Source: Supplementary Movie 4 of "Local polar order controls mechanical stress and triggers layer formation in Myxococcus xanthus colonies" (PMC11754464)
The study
The authors film dense, thin colonies of this rod-shaped gliding soil bacterium. They measure cell orientation, velocity, polarity and the forces cells exert on their substrate, to study the mechanics of colony shape.

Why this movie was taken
It illustrates how out-of-plane deformation of the substrate is measured. Cells lie on a soft polyacrylamide gel (430 Pa shear modulus for main-text data) containing 110 nm fluorescent beads, with air above, imaged from below through the gel by spinning disk confocal (60x). Left: bright field image of the cells. Middle: laser image of the beads in the same area, shown in a red-hot scale. Right: gel surface displacement in z, perpendicular to the undeformed surface, calculated from bead brightness; red positive, blue negative, white zero, scale -1 to +1 µm. Frames are 15 s apart; the printed clock runs from 0.25 to 35.00 min. Scale bar 10 µm. The strain is not stated for this movie.

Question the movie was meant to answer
Does the height of the gel surface change over time, where, and how does this relate to the arrangement of the cells on it?

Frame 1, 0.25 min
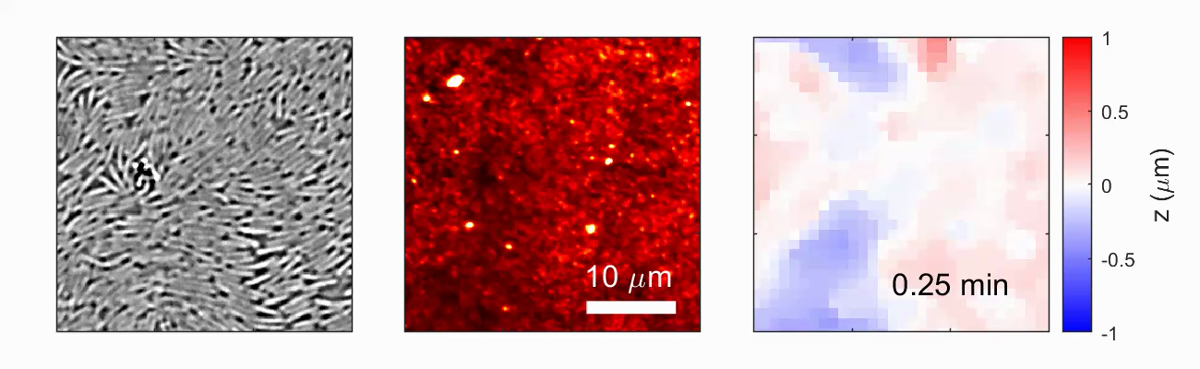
This is a crowded layer of *Myxococcus xanthus*, flexible rods that move along their long axis and periodically reverse. In other work, they are driven by type IV pili, which extend from a pole and pull, and by Agl–Glt gliding complexes, which grip the substrate along the cell body. Packed rods align with their neighbours, so the layer behaves as an active nematic. Where alignment breaks down, at topological defects, cells are known to climb into a second layer (at +1/2 defects) or open holes (at −1/2 defects). The gel lets the experiment ask whether such changes also push or pull the substrate vertically, with bead brightness reporting surface height.

At this moment the sheet is almost confluent. Cells form aligned domains that bend into one another, including a broad arch of side-by-side rods. Packing loosens at the flank of this arch, where wider gaps separate the cells, and orientations clash around a small dark cluster, possibly a gap or a clump of cells. The gel is already uneven: a patch beneath part of the arching cells and a smaller one at the opposite edge of the field are displaced by roughly −0.3 to −0.35 µm, where beads are dimmer, with a small raised spot beside the second patch, while most of the surface lies near zero. A second layer of cells, in-plane cell pressure or capillary tension from the overlying liquid film could cause this, but one frame cannot separate them from uneven illumination.

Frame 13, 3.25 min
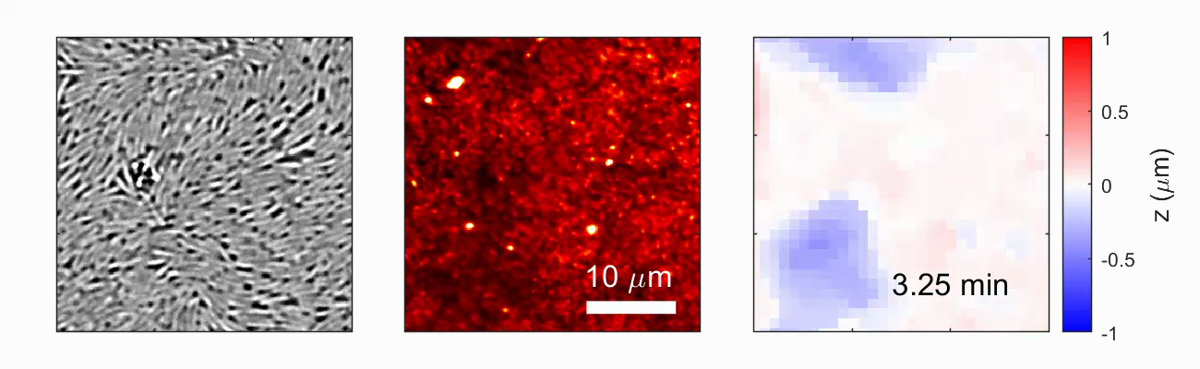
The cells keep gliding and rearranging, and the gel beneath them changes shape within minutes. Rods have moved into the loose flank of the arch, closing most of its wide gaps by about 1.75 min, and the arch has become a tighter bend. Beneath its side, the depression is remodelled rather than deepened: it still covers about 135 µm² of the field at near −0.4 µm. A shallow arm reaching toward the middle of the layer appears by 0.75 min and is gone by about 2.75 min, while the opposite depression grows from about 45 to 70 µm² and the small raised spot beside it flattens. Such recovery fits an elastic gel springing back where the local load is removed. Fixed uneven illumination alone would not reshape the patches this way.

The depressions overlap the bent alignment only partly, so bending by itself does not explain them; patches of extra cells lying over the first layer are a possible source that these frames do not resolve. The dark cluster stays put as neighbours rearrange, so it is more likely an anchored clump or debris than a passing gap, and no comparable depression forms beneath it.

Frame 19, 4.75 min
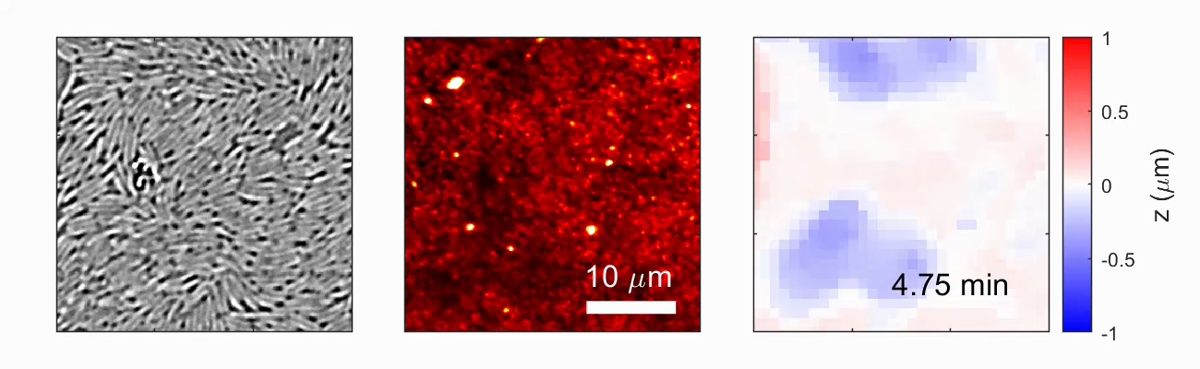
The layer is now redistributing its vertical load: the lower depression spreads sideways toward the crest of the arch. It starts as one compact patch, extends a shallow arm from about 4.0 min, and by 4.75 min has two lobes at roughly −0.3 to −0.4 µm, while its lower margin recovers toward zero. The second lobe lies at the sharpest bend, where rods fan around a comet-like pattern resembling a +1/2 defect. In other work, cells converge on such defects and climb into a second layer, so crowding here may be starting one. The original lobe still lies off to the side. The opposite depression widens from about 70 to 100 µm², and rods converge in a second fan just outside its widening end.

Elsewhere, gliding rods separate and leave a gap, widest around 3.75–4.25 min, which neighbours partly refill by 4.75 min. No matching depression forms beneath it, so loss of cell cover does not sink the gel. At the margin of the field beside the dark cluster, another cell-free wedge is just entering view by 4.75 min, and the gel there rises weakly. A faint dip nearby at 4.25–4.50 min mostly fades, too weak to interpret.

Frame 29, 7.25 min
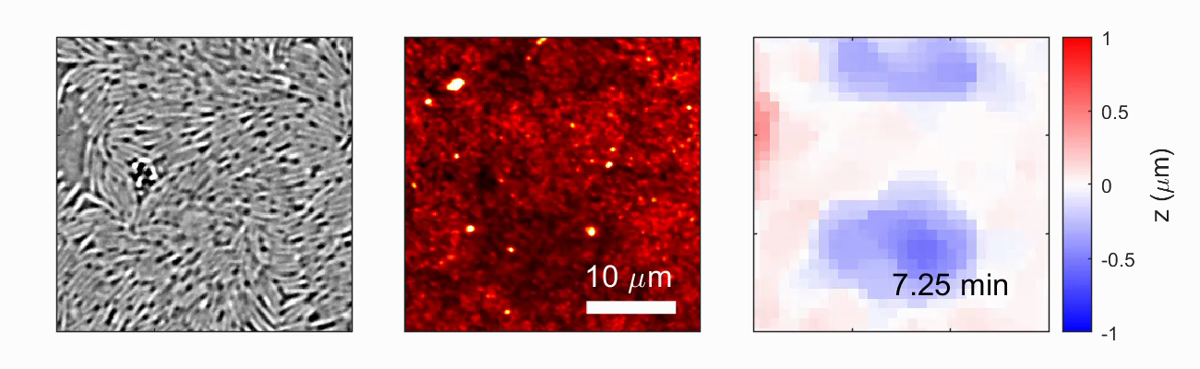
The layer is concentrating its downward load at the comet-like bend, probably as rods drawn toward it overlap into a second layer. The newer lobe near the fanning rods deepens from about −0.3 to −0.5 µm and is the deepest part by about 6 min. The older side lobe shrinks as its outer margin recovers toward zero, and the beads dim and brighten to match. Above the depressed gel the rods look mottled and less aligned than the clean, parallel rods around it, and this change in texture ends close to the depression's margin, as stacked cells would. A depth of about half a micrometre is also roughly one cell thickness, whereas in-plane compression would have no reason to stop there. The opposite depression shifts its strength from one lobe to the other, toward the second fan of converging rods.

At the flank of the layer, beside the dark cluster, rods separate from about 5.5–6 min and a smooth, cell-free gap widens. The gel beneath it rises to about +0.3 to +0.4 µm, highest inside the gap. A weaker rise at the margin was there slightly earlier, perhaps because the gap already existed just outside the field. Removing cells thus seems to let the gel come up, though liquid pulling at the gap's rim could add to it.

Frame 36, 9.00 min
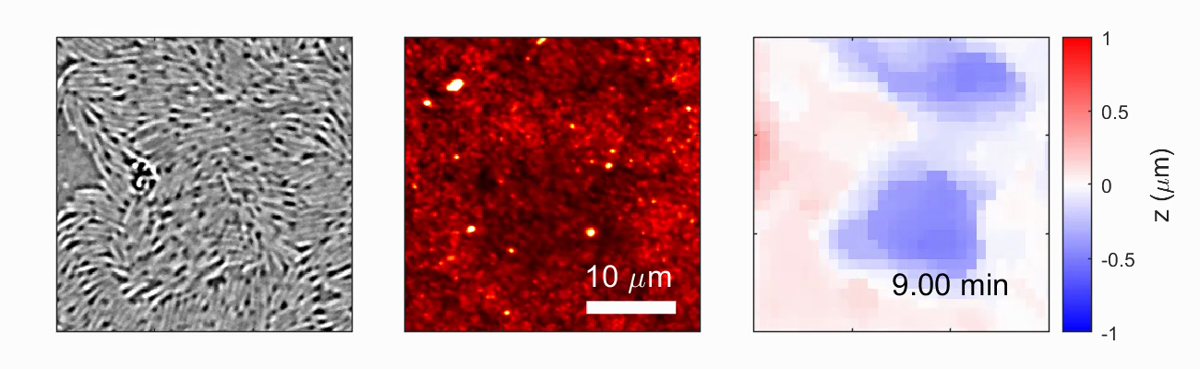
The layer's downward load is now travelling with the cells. The comet-like bend moves a few micrometres toward the middle of the layer, its rods arching tightly by about 8.25 min, and the depression beneath follows: its outer margin recovers while its inner side sinks. The deep spot near −0.5 µm softens into a broader, roughly triangular patch at −0.4 to −0.5 µm, topped by mottled, overlapping-looking rods with cleaner rods around them. In other work, +1/2 defects in *M. xanthus* layers move head-first and draw in cells, so the moving defect probably feeds a second layer that spreads behind its head, which would explain why the patch is wider than the bend.

The opposite depression keeps shifting to one lobe, which deepens to about −0.4 to −0.5 µm and extends inward as the other recovers. From about 8.25 min a shallow dip of roughly −0.1 µm connects the two depressions. Together they now cover about 310 µm² of the field, up from about 260 µm² at 7.25 min.

At the flank, rods pack against the gap's lower rim, but the gap stays open. The gel beneath it remains raised, sinking slightly from its peak to about +0.3 µm, so the rise still marks the place without cells.

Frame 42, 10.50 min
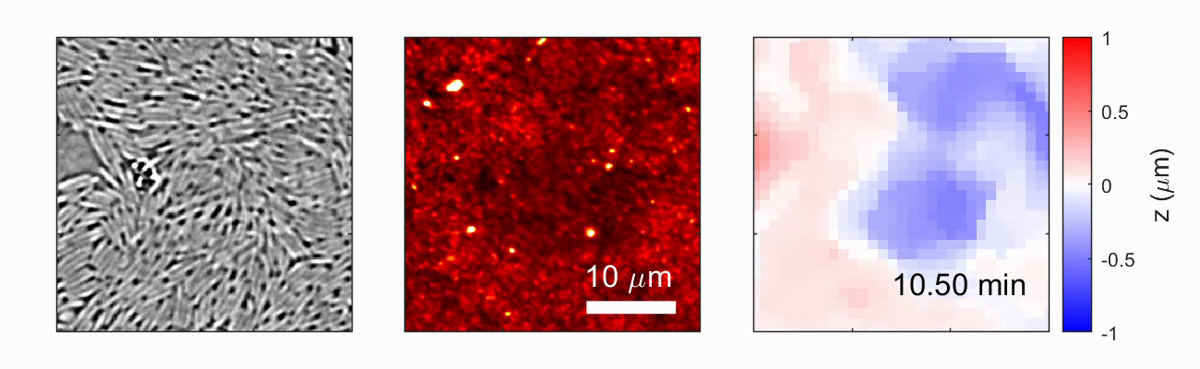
The layer is spreading its downward load into a connected pattern ahead of the comet-like bend. The bend keeps moving toward the middle of the layer, with rods arching around its head, and the lower depression follows as its trailing margin recovers toward zero. Its deepest part stays near −0.5 µm, again about one cell thickness, as expected if a patch of second-layer cells shifts along with the bend.

The opposite depression grows a curved arm from about 9.75 min, reaching −0.4 to −0.5 µm, while its older outer lobe weakens. Rods had been converging in a tight fan just outside this depression until about 9 min, and the arm now sinks through that place, so this second +1/2-like site probably gives rise to overlapping cells too. The shallow bridge noted earlier deepens to about −0.3 µm by 10.50 min, so the depressions nearly enclose a less-displaced pocket.

Behind the bend, rods splay around a small three-armed gap that resembles a −1/2 defect, visible by 10.50 min; the gel there stays near zero. At the flank, the gap reaches farther inward around 10 min, and the raised gel beneath it widens with it. Bulge size therefore follows the cell-free area here.

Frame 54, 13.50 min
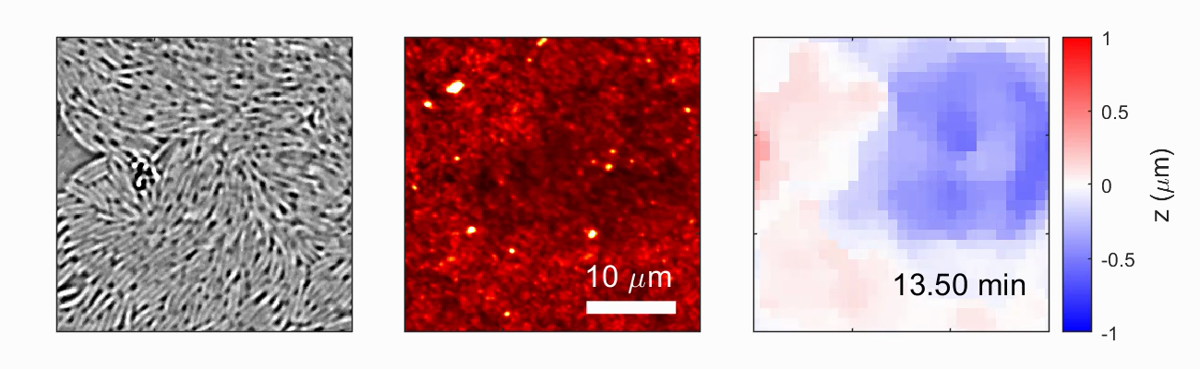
The layer's separate depressions merge into one broad basin as the comet-like bend advances further into the layer. The bridge between them sinks first, to about −0.3 to −0.4 µm by 11.5 min. By 12.5 min a deep spot near −0.5 µm lies between them, close to the bend's head, where rods curve around and fan out behind. The trailing margin keeps recovering while beads ahead dim, and the depressed area grows from about 370 to 460 µm², nearly half the field.

The basin is not a smooth bowl: most of it now sits at about −0.3 to −0.5 µm and the rest of the field near zero, with less gel in between. Such a plateau fits a sheet of second-layer cells, about one cell thick, better than pressure that fades with distance from a defect. The less-displaced pocket shrinks and sinks to about −0.2 µm, as if the overlapping layer were closing over it. The deepest gel, near −0.6 µm, is along the outer arm, away from the bend's head but where the second fan of rods had been, so more than one site probably supplied the layer.

At the flank, rods partly refill the gap, and the bulge shrinks with it toward the gap's side, keeping the link between missing cells and raised gel.

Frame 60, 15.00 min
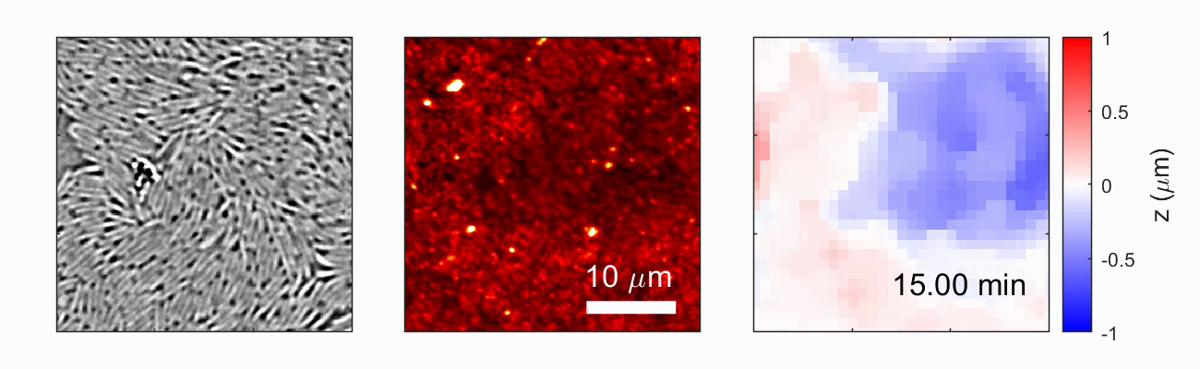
The basin now holds its size and fills in, rather than advancing as a localized patch. Its area stays near 460 µm², the less-displaced pocket sinks gradually from about −0.2 to −0.3 or −0.4 µm and blends into its surroundings, while the central deep spot stays near −0.5 µm. The comet-like bend shifts only slightly, with rods still fanning out behind its head. The second layer has therefore probably covered the pocket and stopped spreading for now, so the gel settles toward one common depth. The deepest gel, near −0.6 µm, gathers toward the lower end of the outer arm, again away from the bend's head.

Behind the bend, rods loosen further around the three-armed gap that resembles a −1/2 defect. The gel there stays near zero, as under a single layer of cells.

Rods narrow the flank gap to a small wedge, and the raised gel shrinks with it to a few square micrometres, still peaking near +0.3 µm in the remaining cell-free corner. The height of the bulge persists while its area follows the gap.

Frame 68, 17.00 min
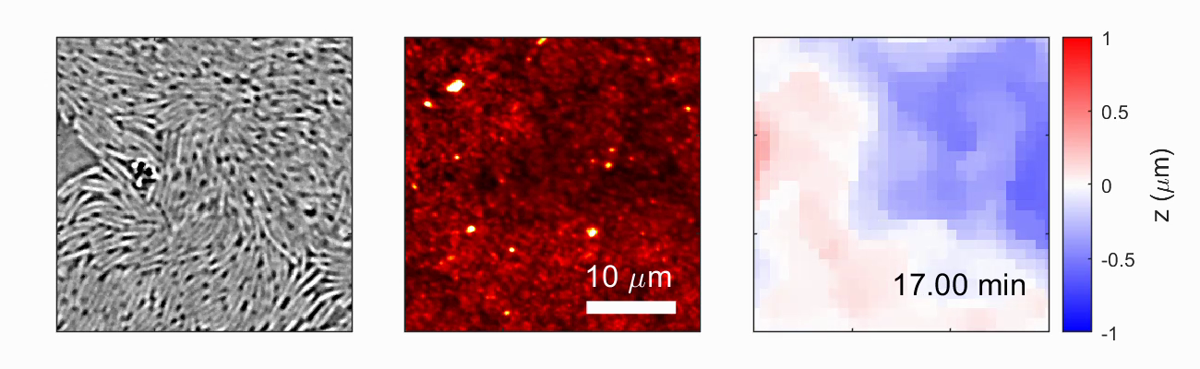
The layer is shifting its deepest load toward the outer arm while the basin keeps nearly the same area, about 460–480 µm². The arm stays deepest, near −0.6 µm, while its deep zone widens and extends down the flank. The upper basin sinks to about −0.5 µm. Meanwhile the basin's lower margin and its tongue toward the dark cluster recover toward zero, mostly after 16 min. Gain on one side and loss on the other suggest that second-layer cells glide across the first layer, with the gel sinking where they arrive and springing back where they leave. Rods still arch and fan around the comet-like bend, but the deep arm lies away from its head.

Rods loosen further around the three-armed gap, leaving several elongated spaces by 17 min. The basin's edge now reaches toward this region, but the gel directly beneath the gap sinks little, so thinning of the cell cover is not what presses it down.

At the opposite flank, rods separate beside the dark cluster and reopen the gap, visibly by 15.75 min. The raised gel beneath it widens again, at about +0.3 µm, so bulge and gap grow together.

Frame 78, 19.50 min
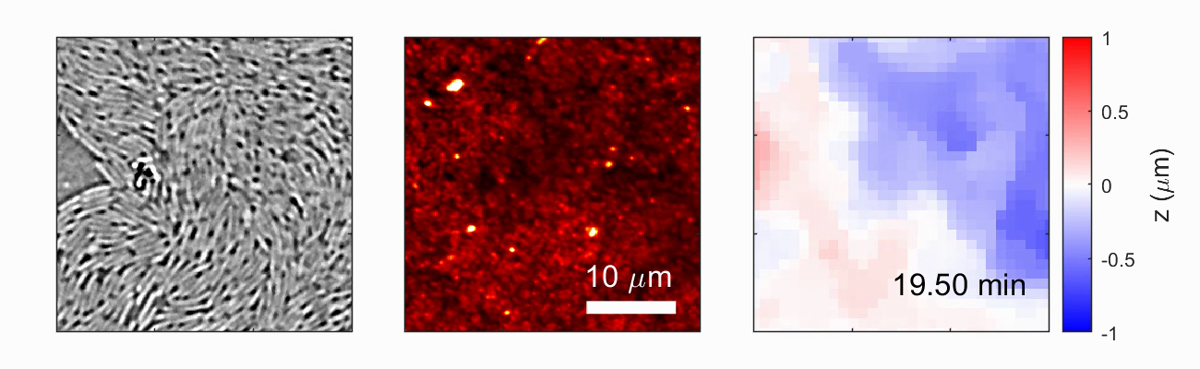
The load is settling into two deep zones: a central spot stays near −0.5 to −0.6 µm, while the outer arm's deepest zone, near −0.6 µm, migrates down the flank. Between about 17.5 and 18.75 min, rods repack the elongated spaces around the three-armed gap into a dense, curving domain. The arm extends to this region's edge over the same period, and gel previously near zero sinks to roughly −0.2 to −0.3 µm. Above the newly sunken gel on the outer side, rods are now clearly less aligned than before, so cells have probably moved in as a second layer over the refilled first one, rather than merely restoring contact.

The basin's margin toward the dark cluster recovers steadily where the rods look like a single aligned layer, so packed cells alone do not depress the gel. Meanwhile its upper edge widens near rods that arch tightly by 19.5 min. Gain and loss nearly balance, and the depressed area remains about 500 µm².

The flank gap remains open and wide, with its own bulge near +0.3 µm. Only the weaker rise under the surrounding packed cells retreats, so the strongest rise stays confined to the cell-free area.

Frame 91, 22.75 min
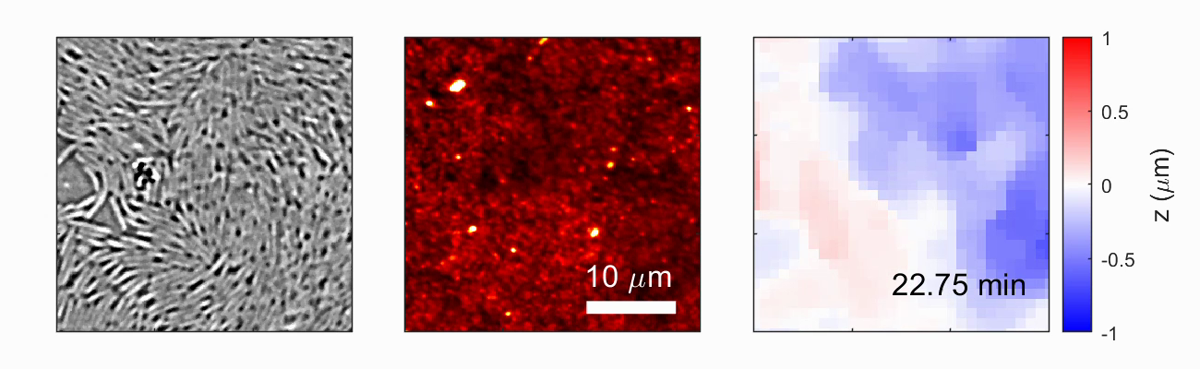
The basin is dividing again into two regions without losing area, about 500 µm². The central spot stays near −0.5 to −0.6 µm, while the lower part of the outer arm becomes a broader lobe, still near −0.6 µm, that extends inward. Gel between them recovers from about 21.75 min, leaving a saddle near −0.1 to −0.2 µm by 22.75 min. Rods cover both the saddle and the depressions, so the difference is probably in layering: the second layer thins or parts over the saddle while it persists on either side. Rods above the basin remain markedly less aligned than those outside it, consistent with overlap. Below the dark cluster, rods converge in a fan that points toward the lower lobe, though its convergence point still lies on gel near zero.

At the flank, rods spread from the lower rim into the gap from about 21.25 min; by 22.75 min several bridge it and the packing below the dark cluster is looser. As they do so, the bulge beneath the gap drops within about a minute from near +0.3 to about +0.1 µm, a prompt response to returning cells. A weak rise of up to about +0.15 µm strengthens farther inward, partly beneath the loosened rods but also under packed ones.

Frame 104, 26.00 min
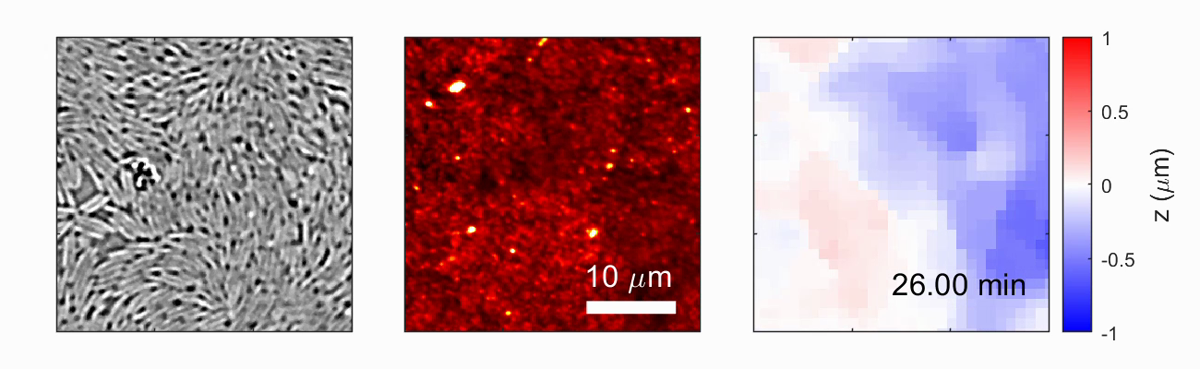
The layer is withdrawing its downward load from the side nearer the dark cluster while holding it at the two deep sites. The upper basin's margin recovers toward zero, mostly after 24.25 min, although rods still cover it, and the depressed area begins to fall, from about 500 to 475 µm². The central spot stays near −0.5 µm and the lower lobe near −0.6 µm. The lobe spreads inward until about 24.25 min; from about 25 min, the saddle between the deep sites becomes a smaller pocket near −0.1 µm. This fits second-layer cells leaving the margin, so that a single layer remains and the elastic gel recovers.

Below the dark cluster, rods reorganize into a broad, tightly curved arch, and their convergence point moves several micrometres away from the cluster, up to the edge of the lower lobe. The gel beneath the arch stays near zero or slightly raised, as under one layer, and sinks only beyond the point where the rods converge. Bending alone therefore does not depress the gel; rods probably have to converge and climb over one another first.

Rods largely fill the flank gap, and the bulge there fades. The separate inward rise broadens, then contracts by 26 min while staying near +0.1 to +0.15 µm under packed cells, so a monolayer need not lie exactly at zero.

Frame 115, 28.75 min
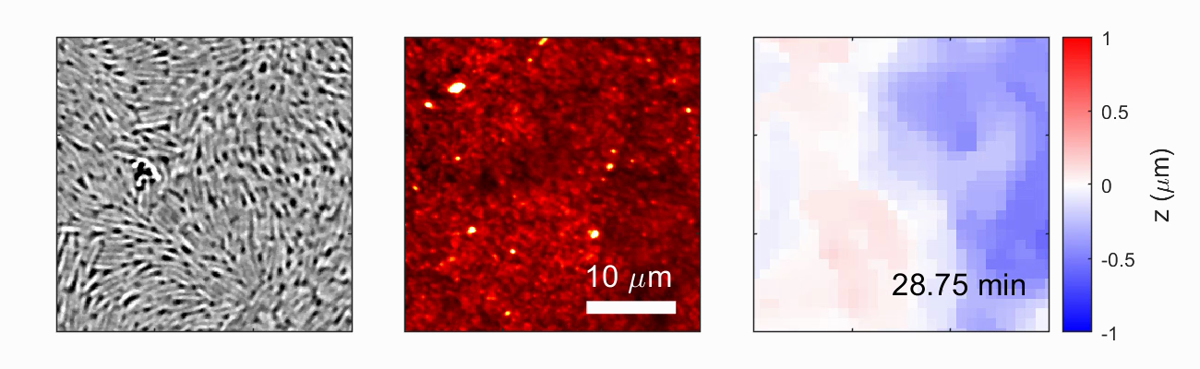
The layer is drawing its downward load farther from the dark cluster and rejoining the two deep sites. The upper basin's near margin retreats steadily by a few micrometres and reaches zero or slightly above, while beads there brighten, and the depressed area falls from about 475 to 425 µm². Packed, well-aligned rods still cover the recovered gel, whereas the rods over the remaining basin look mottled and poorly aligned; the second layer has probably withdrawn and left one layer behind. The central spot softens to about −0.4 to −0.5 µm. The small pocket between the sites lasts until about 27.25 min, then sinks to roughly −0.2 µm as the lower lobe extends up the outer flank near −0.5 to −0.6 µm. The split was therefore temporary, as if overlapping cells had moved back over the pocket.

Rods fill the last flank spaces by about 28 min and form a continuous, curving sheet below the cluster, with the gel under the former gap back near zero. Their convergence point stays at the lower lobe's edge, with the deepest gel just beyond it, as expected if converging rods supply the overlapping layer. The weak inward rise persists beneath the sheet at about +0.1 µm.

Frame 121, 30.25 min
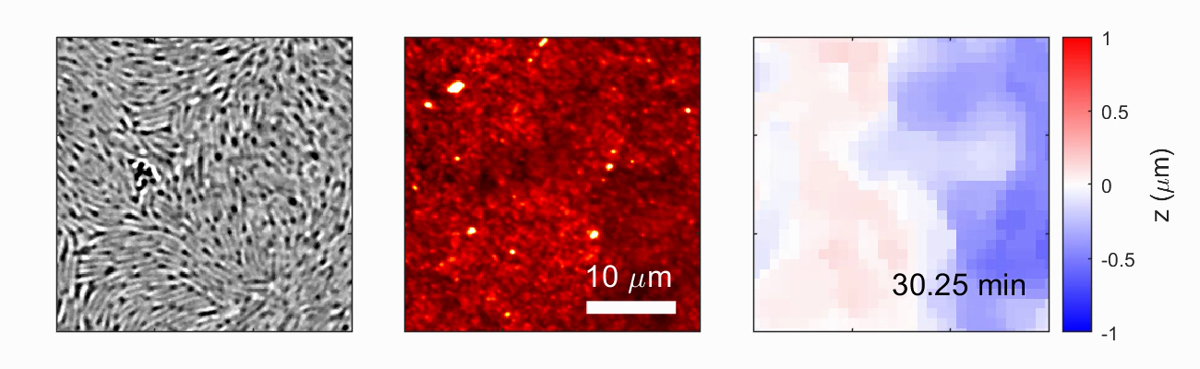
The layer is releasing load between its two deep sites, so the rejoining described in the last note was only brief. The central spot weakens from about −0.4 to −0.5 µm toward −0.2 µm, mostly after 29.5 min, and beads there brighten slightly. The recovered gel forms a shallow tongue toward the dark cluster, splitting the basin into an upper depression near −0.4 µm and a lower lobe near −0.5 to −0.6 µm, still linked along the outer flank. The depressed area drops below 400 µm².

Around 29.25–29.75 min, rods beside the cluster form a ragged band that clashes with its neighbours, then repack by 30.25 min. This band lies along the basin's near margin rather than over the central spot, and the gel inward of it rises mostly afterwards. It may be the fraying edge of the second layer, whose cells rejoin the layer below as the gel springs back, though a change in liquid tension remains possible.

Below the cluster, rods still converge in a tight fan at the margin of the lower lobe. Raised patches join into a weak ridge near +0.1 µm beneath packed cells, again showing that one layer of cells does not depress the gel.

